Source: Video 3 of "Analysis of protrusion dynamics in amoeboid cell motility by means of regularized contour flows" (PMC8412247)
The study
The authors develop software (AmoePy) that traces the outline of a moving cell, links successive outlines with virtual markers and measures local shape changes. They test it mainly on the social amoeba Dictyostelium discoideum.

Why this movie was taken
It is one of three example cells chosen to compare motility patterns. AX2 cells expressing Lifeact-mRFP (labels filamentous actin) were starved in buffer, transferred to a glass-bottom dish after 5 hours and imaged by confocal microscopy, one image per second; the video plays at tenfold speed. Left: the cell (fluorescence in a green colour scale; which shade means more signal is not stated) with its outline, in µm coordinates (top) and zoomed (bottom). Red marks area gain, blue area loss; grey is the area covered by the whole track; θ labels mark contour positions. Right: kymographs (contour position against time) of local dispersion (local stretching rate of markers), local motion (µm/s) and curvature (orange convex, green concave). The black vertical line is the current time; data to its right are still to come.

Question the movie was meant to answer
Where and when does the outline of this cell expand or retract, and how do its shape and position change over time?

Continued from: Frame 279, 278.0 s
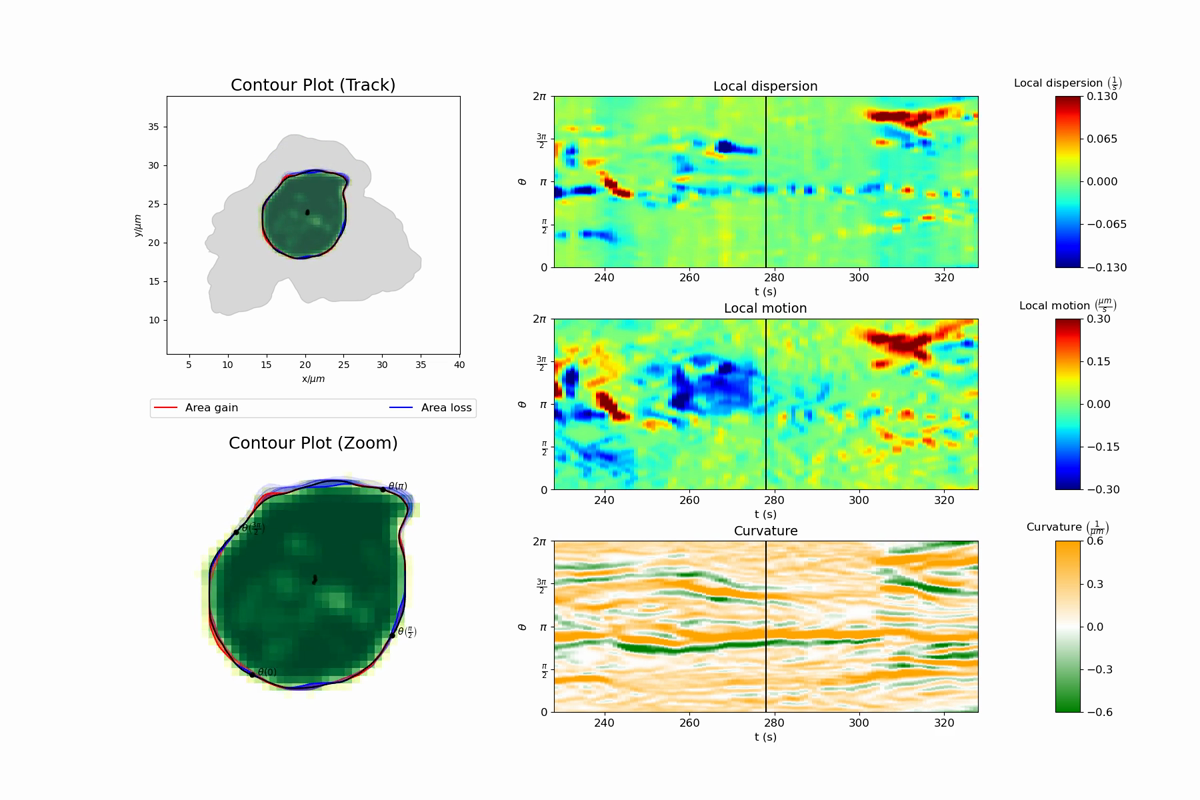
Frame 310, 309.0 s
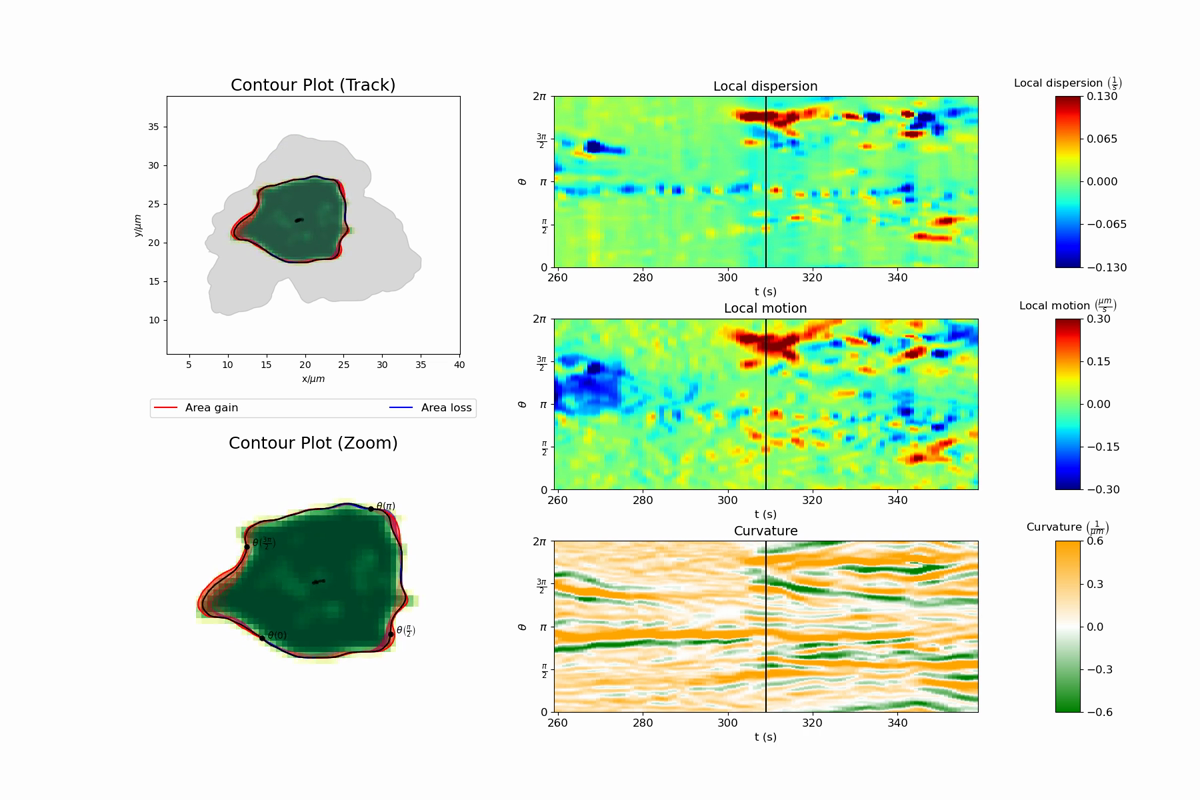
The cell rests for about 20 s, then breaks symmetry and sends out a new pseudopod almost opposite its last corner. Until about 300 s its outline barely moves, its outlined area holding near 100 µm², and only the small corner near θ(π) slowly withdraws, its contour repeatedly shortening. From about 302 s the smooth cortex between θ(3π/2) and θ(0) bulges, then extends about 3 µm beyond 0.3 µm/s into a tapered arm, with strong local stretching. The new concave flanks suggest localised, probably actin-driven pushing, although a pressure-driven bleb could have started it. The pause was thus temporary; the retracted front perhaps freed actin regulators for a new site. Small projections also appear near θ(π/2), and the centroid has moved only about 1.5 µm.

The largest pale interior patch is already present at the start of the pause. It drifts toward the θ(0) side and fluctuates in size from second to second without growing steadily; then it breaks up and fades at 295-299 s, just before the new arm starts. If pale means less Lifeact, it is probably an organelle or vacuole cluster that left the focal plane or was dispersed. A contractile vacuole discharging is possible, but the patch shows no clear filling phase.

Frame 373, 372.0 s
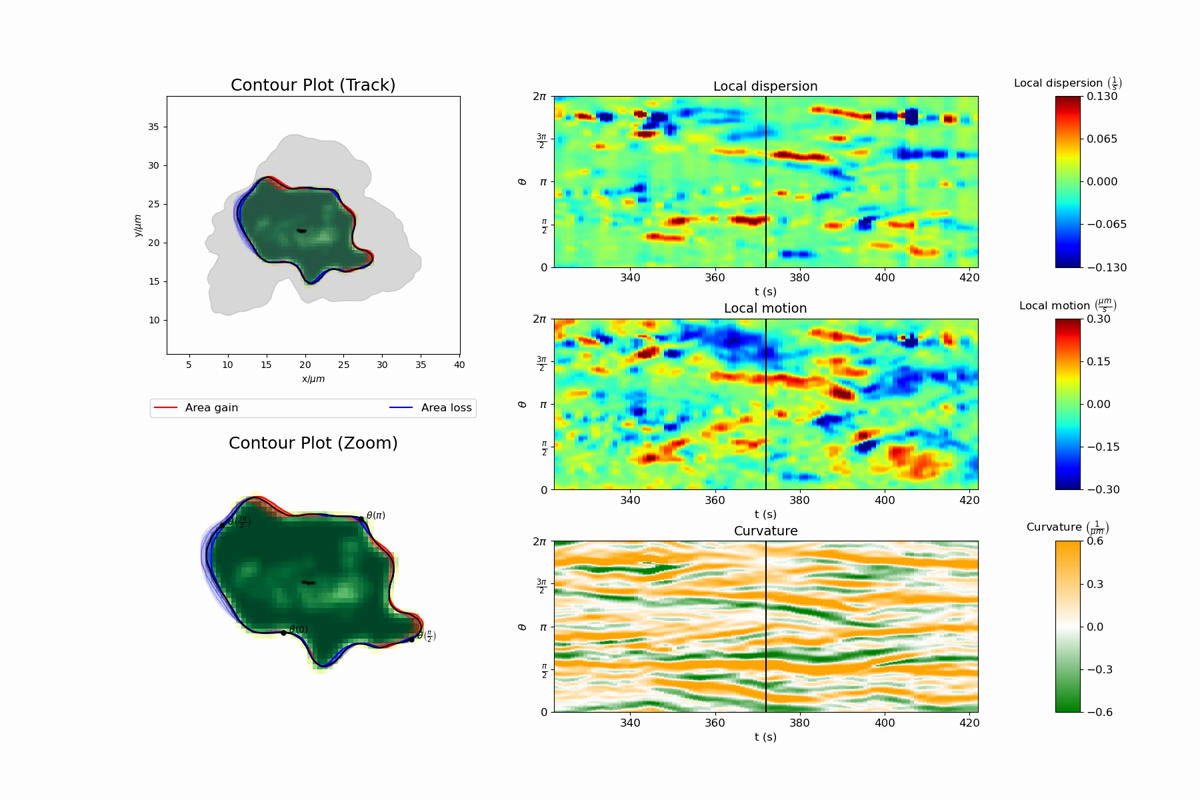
The cell reverses again: the new arm becomes its trailing side, while small pseudopods appear on the opposite side. Fast extension ends by about 320 s; the arm then widens as the concave flank near θ(3π/2) fills, and the centroid shifts roughly 1-2 µm that way. The arm's tip first gives way at about 332-338 s, losing about 1 µm, and the arm becomes blunt. At 342-348 s its end is briefly forked: a bump rises beside θ(3π/2), and a small separate patch of signal lies just beyond the old tip, joined to it only by a thin spike in the outline. The patch fades by 350 s. It could be the end of a filopodium or retraction fibre, or membrane left attached as the tip withdrew.

The underside between θ(0) and θ(π/2) grows a pointed projection at about 343-352 s, before the broad retraction (about 0.2-0.3 µm/s) of the former arm side from roughly 352 s. The broad retraction therefore did not trigger that projection, but the earlier, smaller tip retraction could have contributed, and the later one may have supplied cytoplasm or freed actin regulators.

The θ(π/2) corner extends in two bursts, the second still stretching its tip, while the underside projection stalls. Another corner pushes out beside θ(3π/2) from about 360 s. With several fronts competing, the centroid has moved back and net travel is small. The pale interior patches enlarge after 351 s, probably organelles or actin-poor cytoplasm if pale means less Lifeact.

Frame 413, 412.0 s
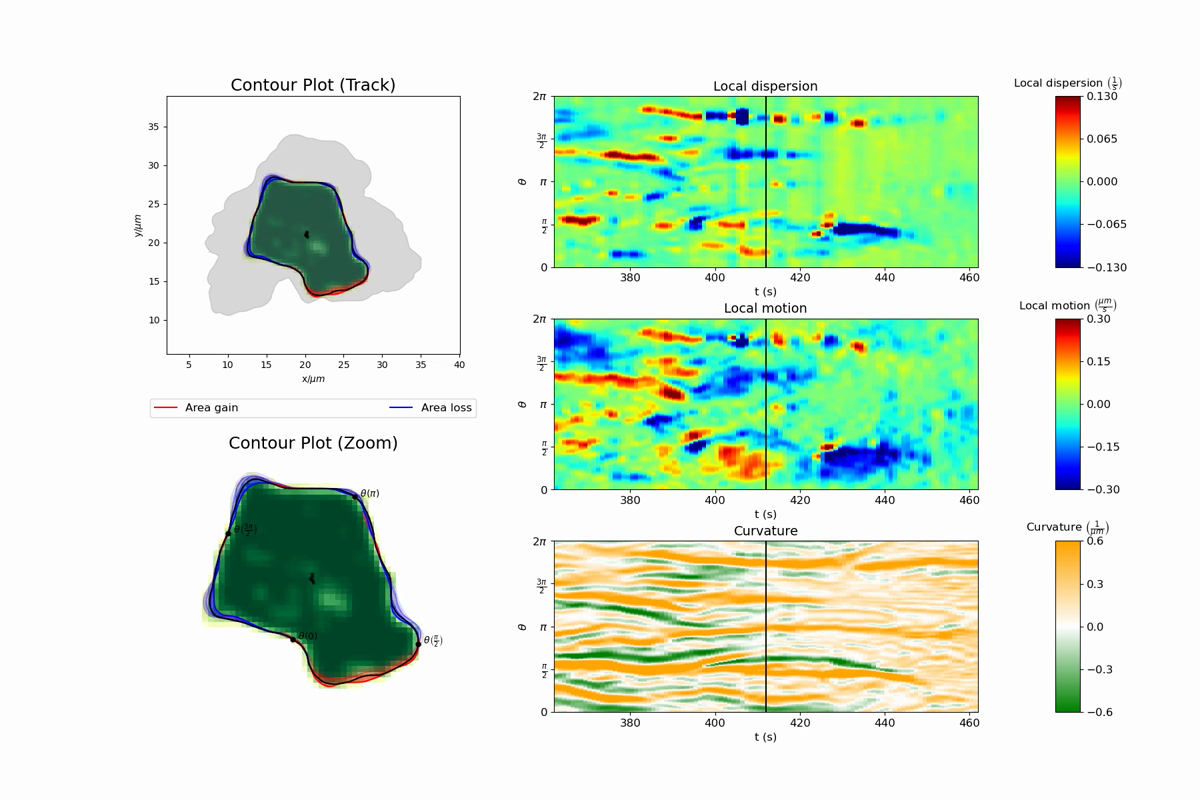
The cell keeps rotating its activity among three corners, and each new pseudopod fails before it can set a direction, so the centroid ends only about 1 µm away. The corner beside θ(3π/2) first lengthens into a finger, strongly stretching its contour until about 385 s, while the underside projection is absorbed. Advance then spreads down both flanks of the finger, most strongly the θ(π)-facing one, and fills the notch by about 393 s, making one broad lobe; probably actin assembly moved sideways from the tip. That lobe withdraws from about 395 s.

A second corner, between θ(3π/2) and θ(0), sharpens as it extends about 2 µm at 388-398 s, then withdraws nearly as far by 404 s. A narrow spike about 1.5 µm long appears there at 405 s and is gone by 407 s. So brief an event could be a thin, poorly attached protrusion, or one that crossed the focal plane. The thin θ(π/2) arm loses its tip near 396 s, and from about 400 s the neighbouring underside pushes out broadly, at up to roughly 0.3 µm/s. Because the opposite lobe was already retracting, displaced cytoplasm or freed actin regulators could have helped, but the outline cannot tell which.

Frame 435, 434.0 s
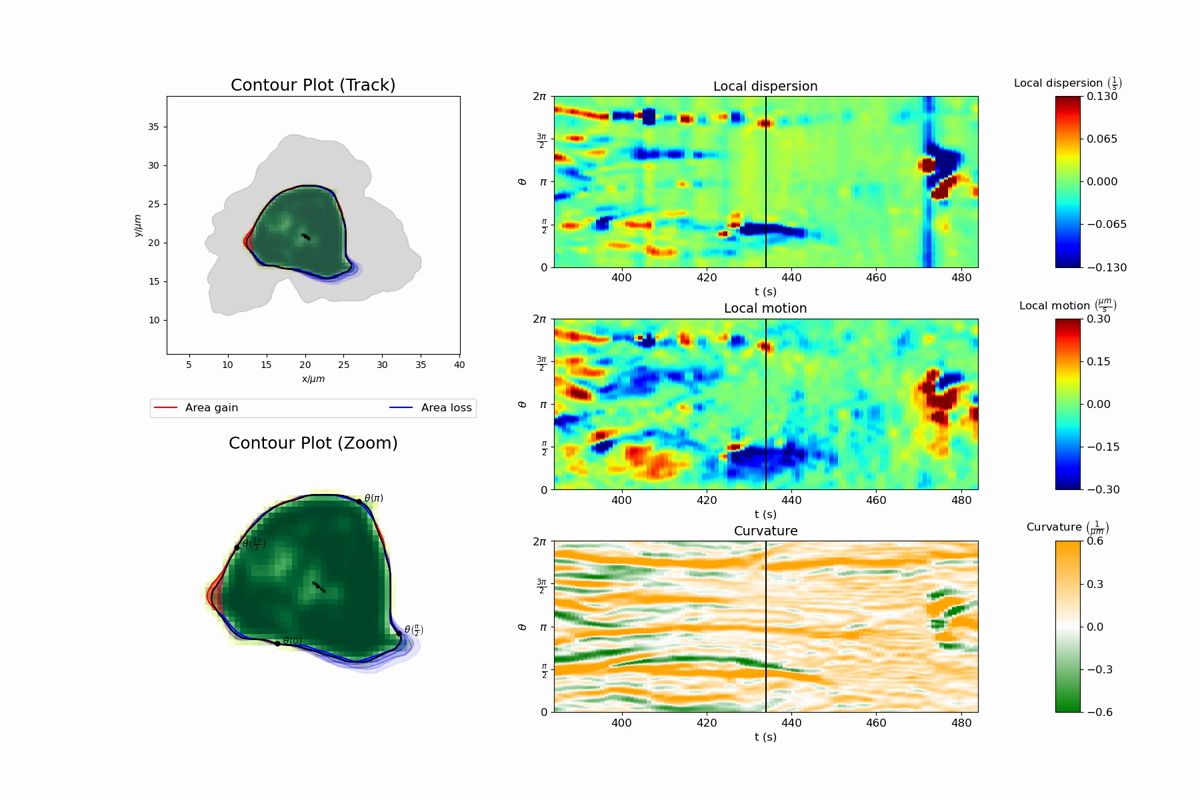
The cell is withdrawing its fronts one after another and becoming compact, much as it did before the pause near 278 s. The underside lobe stops advancing by about 416 s and soon retracts, while the corner between θ(π) and θ(3π/2) keeps receding until about 425 s, leaving a smooth dome. At about 424-427 s a short, narrow tip shoots out at θ(π/2) as the underside beside it withdraws. Within seconds the whole lobe pulls in at about 0.3 µm/s, and its contour shortens strongly. Probably actin growth or adhesion fails there and cortical tension takes over.

The corner between θ(3π/2) and θ(0) remains active: it advances near 416 s, recoils, then makes a small new push by 434 s. With two lobes lost and little gained, the outlined area falls by roughly a fifth. Most displaced cytoplasm therefore probably thickened the cell or left the focal plane, rather than feeding an opposite front. Net centroid movement is under 1 µm.

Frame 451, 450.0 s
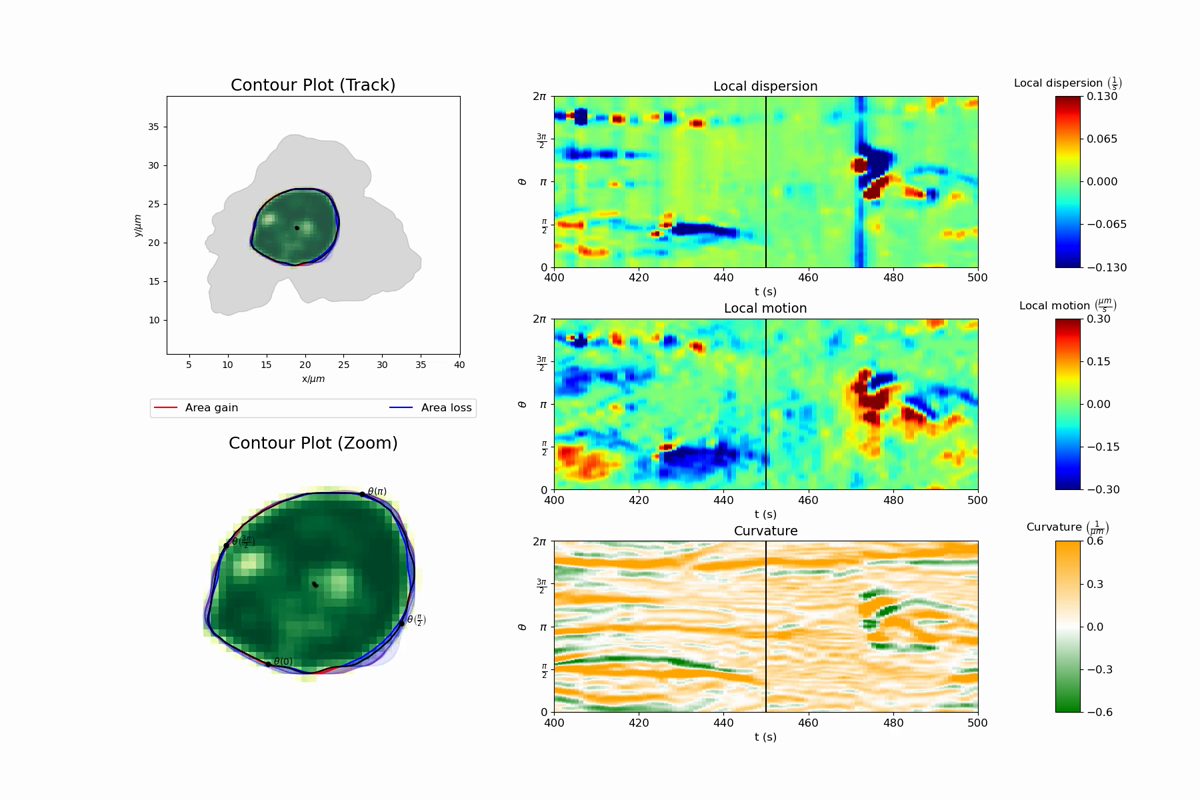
The cell finishes withdrawing its last large lobe and becomes almost round, with no front to replace it. The θ(π/2) corner is drawn in by about 3 µm, fastest until roughly 445 s; its contour shortens strongly and the concave flank above it disappears near 440 s. The opposite corner, between θ(3π/2) and θ(0), ends its small push by about 437 s, then blunts. Cortical tension acting on a weakly attached lobe, without new actin assembly to oppose it, probably explains this rounding.

The centroid shifts about 1-1.5 µm away from the lost corner, mostly because that side disappeared rather than because the other side advanced. The outline is now about 11 by 10 µm, close to the resting shape near 278 s, so this cell has returned to a compact, unpolarised state. The recurrence suggests an intrinsic cycle, though two episodes cannot establish one.

Two pale interior patches become compact and distinct by 450 s; they could be vacuoles or other actin-poor organelles, if pale means less Lifeact.

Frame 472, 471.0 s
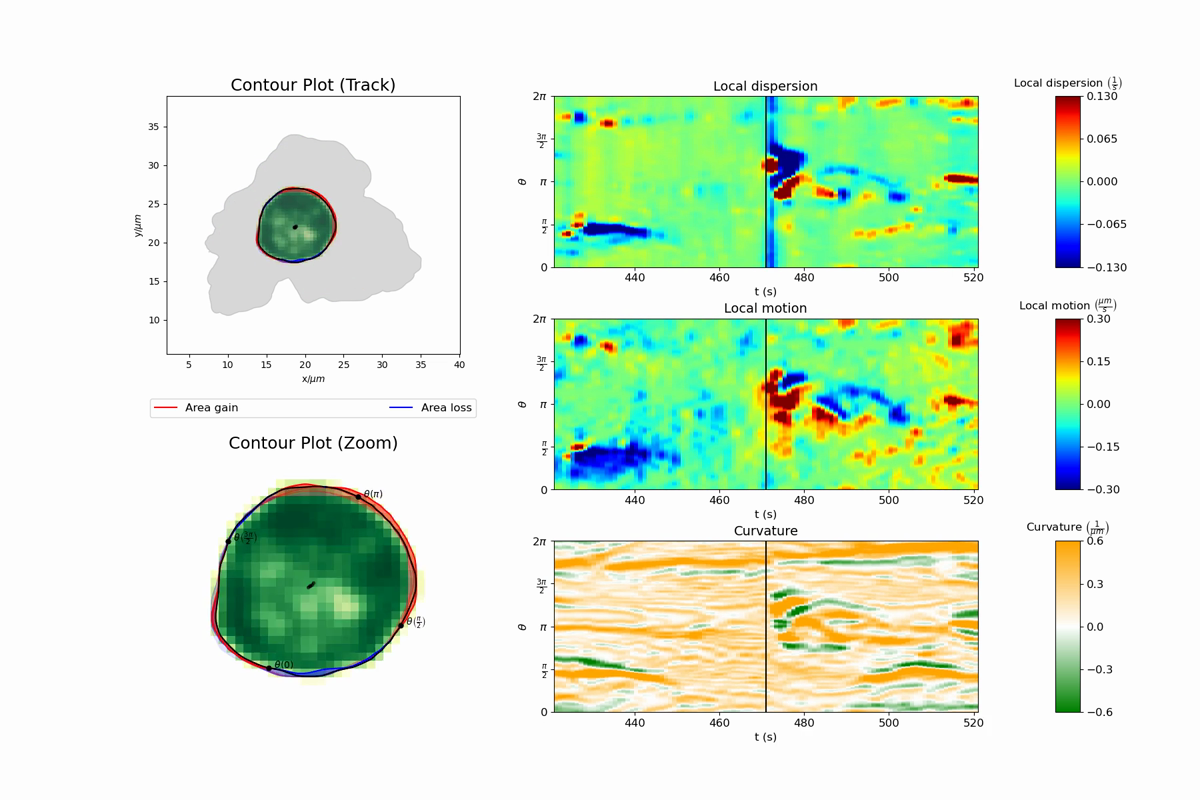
The cell is compact and has no front for about 18 s, but it is still drawing in; only then does it begin to break symmetry. Until about 464 s the edge loses ground slowly and broadly, mostly between θ(π/2) and θ(π) at up to about 0.1 µm/s, so the outlined area shrinks by roughly a sixth and the outline rounds to about 10 µm across. The last corner, between θ(3π/2) and θ(0), blunts further, and the centroid stays within about 0.5 µm. The slow, distributed loss with little local stretching fits cortical tension acting on a cell without protrusions, as it thickens or loosens from the glass. After 278 s, by contrast, the outlined area held almost steady, so the two pauses resemble each other in length and lack of a front, but not in every detail.

The interior changes too: the two compact pale patches give way to several shifting ones, mostly toward θ(0) and θ(π/2), and their combined area more than doubles while the cell outline shrinks. If pale means less Lifeact, the focal plane is probably passing through more of an organelle-rich interior as the cell becomes taller, though organelle movement could contribute.

At 468-471 s the edge around θ(π) starts to gain area, with motion strengthening toward θ(3π/2). New actin assembly could be starting this push, but a pressure-driven bulge is also possible.

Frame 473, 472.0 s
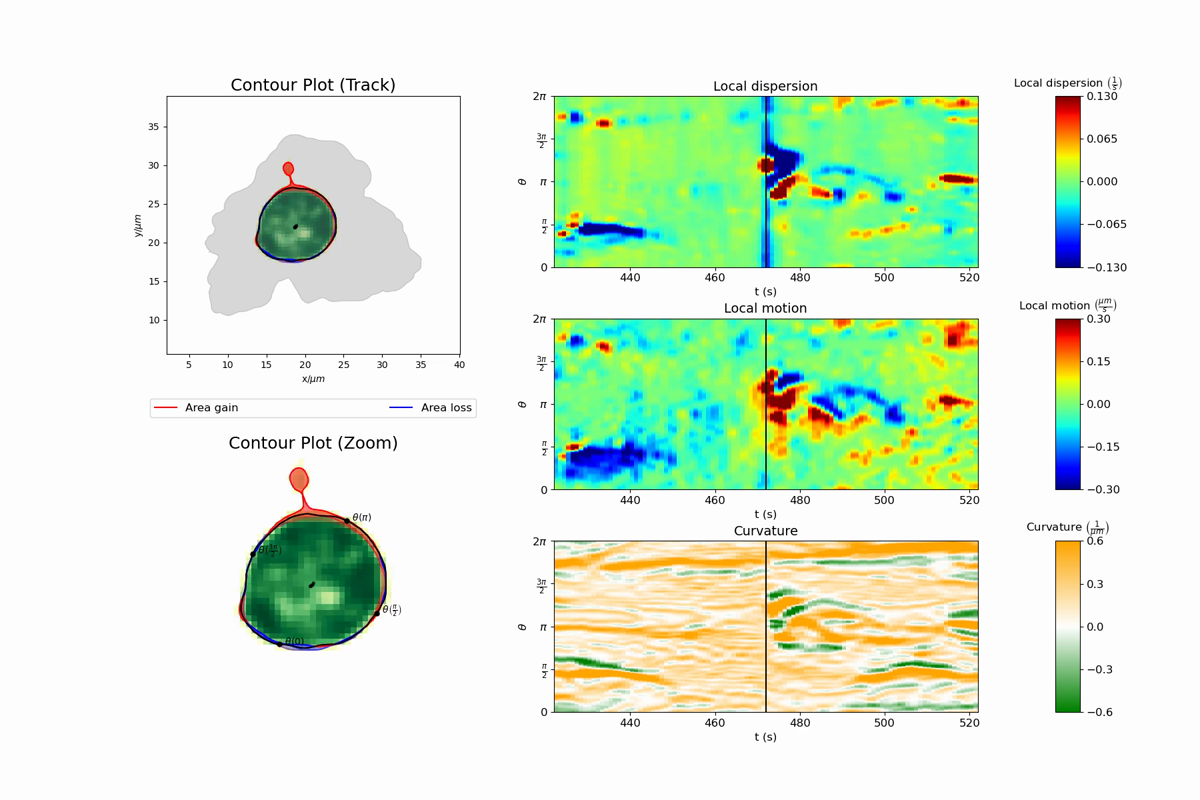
The cell breaks symmetry at a single site between θ(π) and θ(3π/2), where a knob about 1.5 µm wide is added on a thin stalk, reaching roughly 3.5 µm beyond the body. The knob lies only in the gained area, so the outline takes it in over about one second, more than tenfold above the 0.3 µm/s scale. Actin polymerisation is unlikely to build it so quickly, and a bleb usually has a broad neck. More probably, part of a dim projection, a filopodium-like process or a pseudopod above the glass, entered the focal plane or became bright enough for the outline to include it. A detached fragment is less likely but not excluded.

Dispersion is strongly positive there and negative around almost all the rest of the contour. The body barely changes and its centroid stays put, so this negative band probably reflects markers redistributed along a suddenly longer outline, not cell-wide cortical contraction. The broader swelling at the stalk's base supports genuine local protrusion, continuing the gain near θ(π) noted at 471 s.

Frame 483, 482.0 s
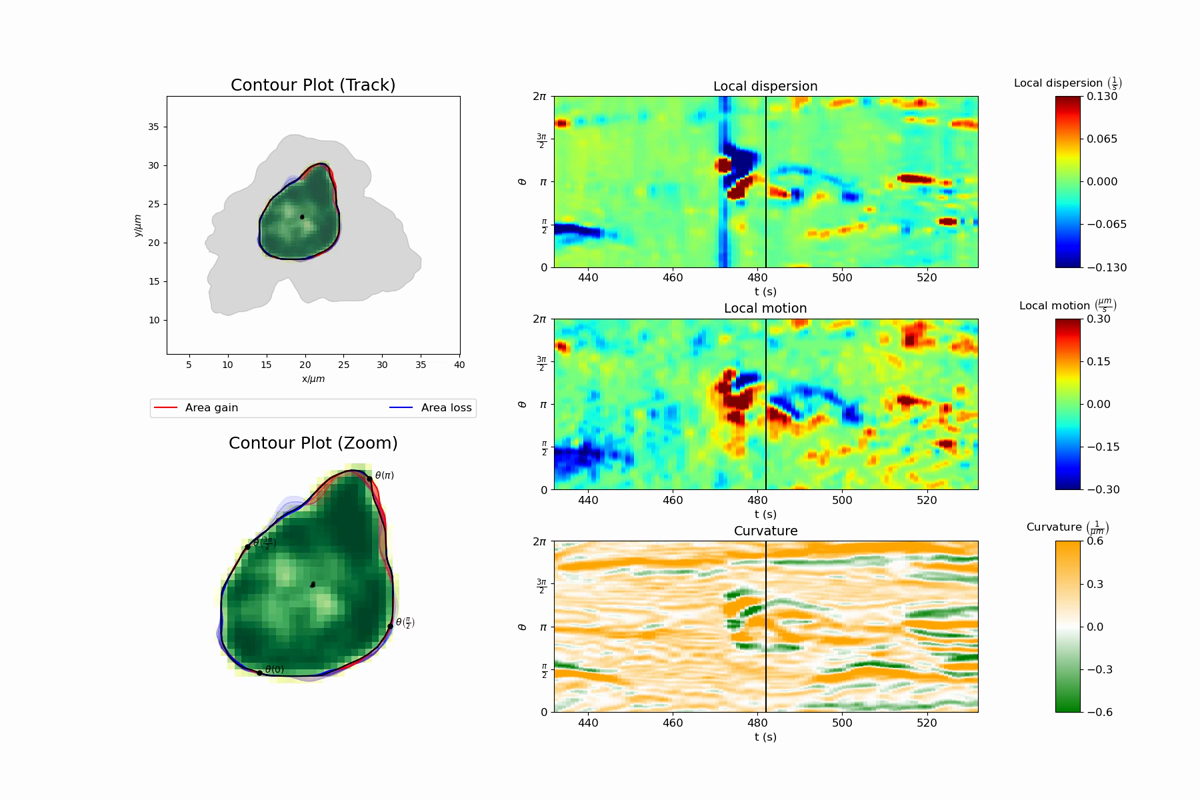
The cell resolves a contest between two neighbouring protrusions and leaves its rounded state with a single front. By 474 s the earlier knob has become a finger broadly joined to the body, so it was not a detached fragment. Its tip is already retreating as a second knob appears on the other side of θ(π). Faint signal lies just outside that knob's outline at 475 s, supporting my view that dim projections are outlined late and their speed exaggerated.

The first finger shrinks to a point by 477 s and is absorbed by about 480 s, its contour shortening strongly, while the second widens into a tapered lobe that still gains along its θ(π/2) side at 482 s. Shared actin regulators or membrane tension could let one win.

The rear barely moves as the centroid shifts about 1.5 µm, so the larger outline probably reflects spreading of a thicker body. If darker means more Lifeact, the uniformly dark lobe is actin-rich and free of the pale organelles.

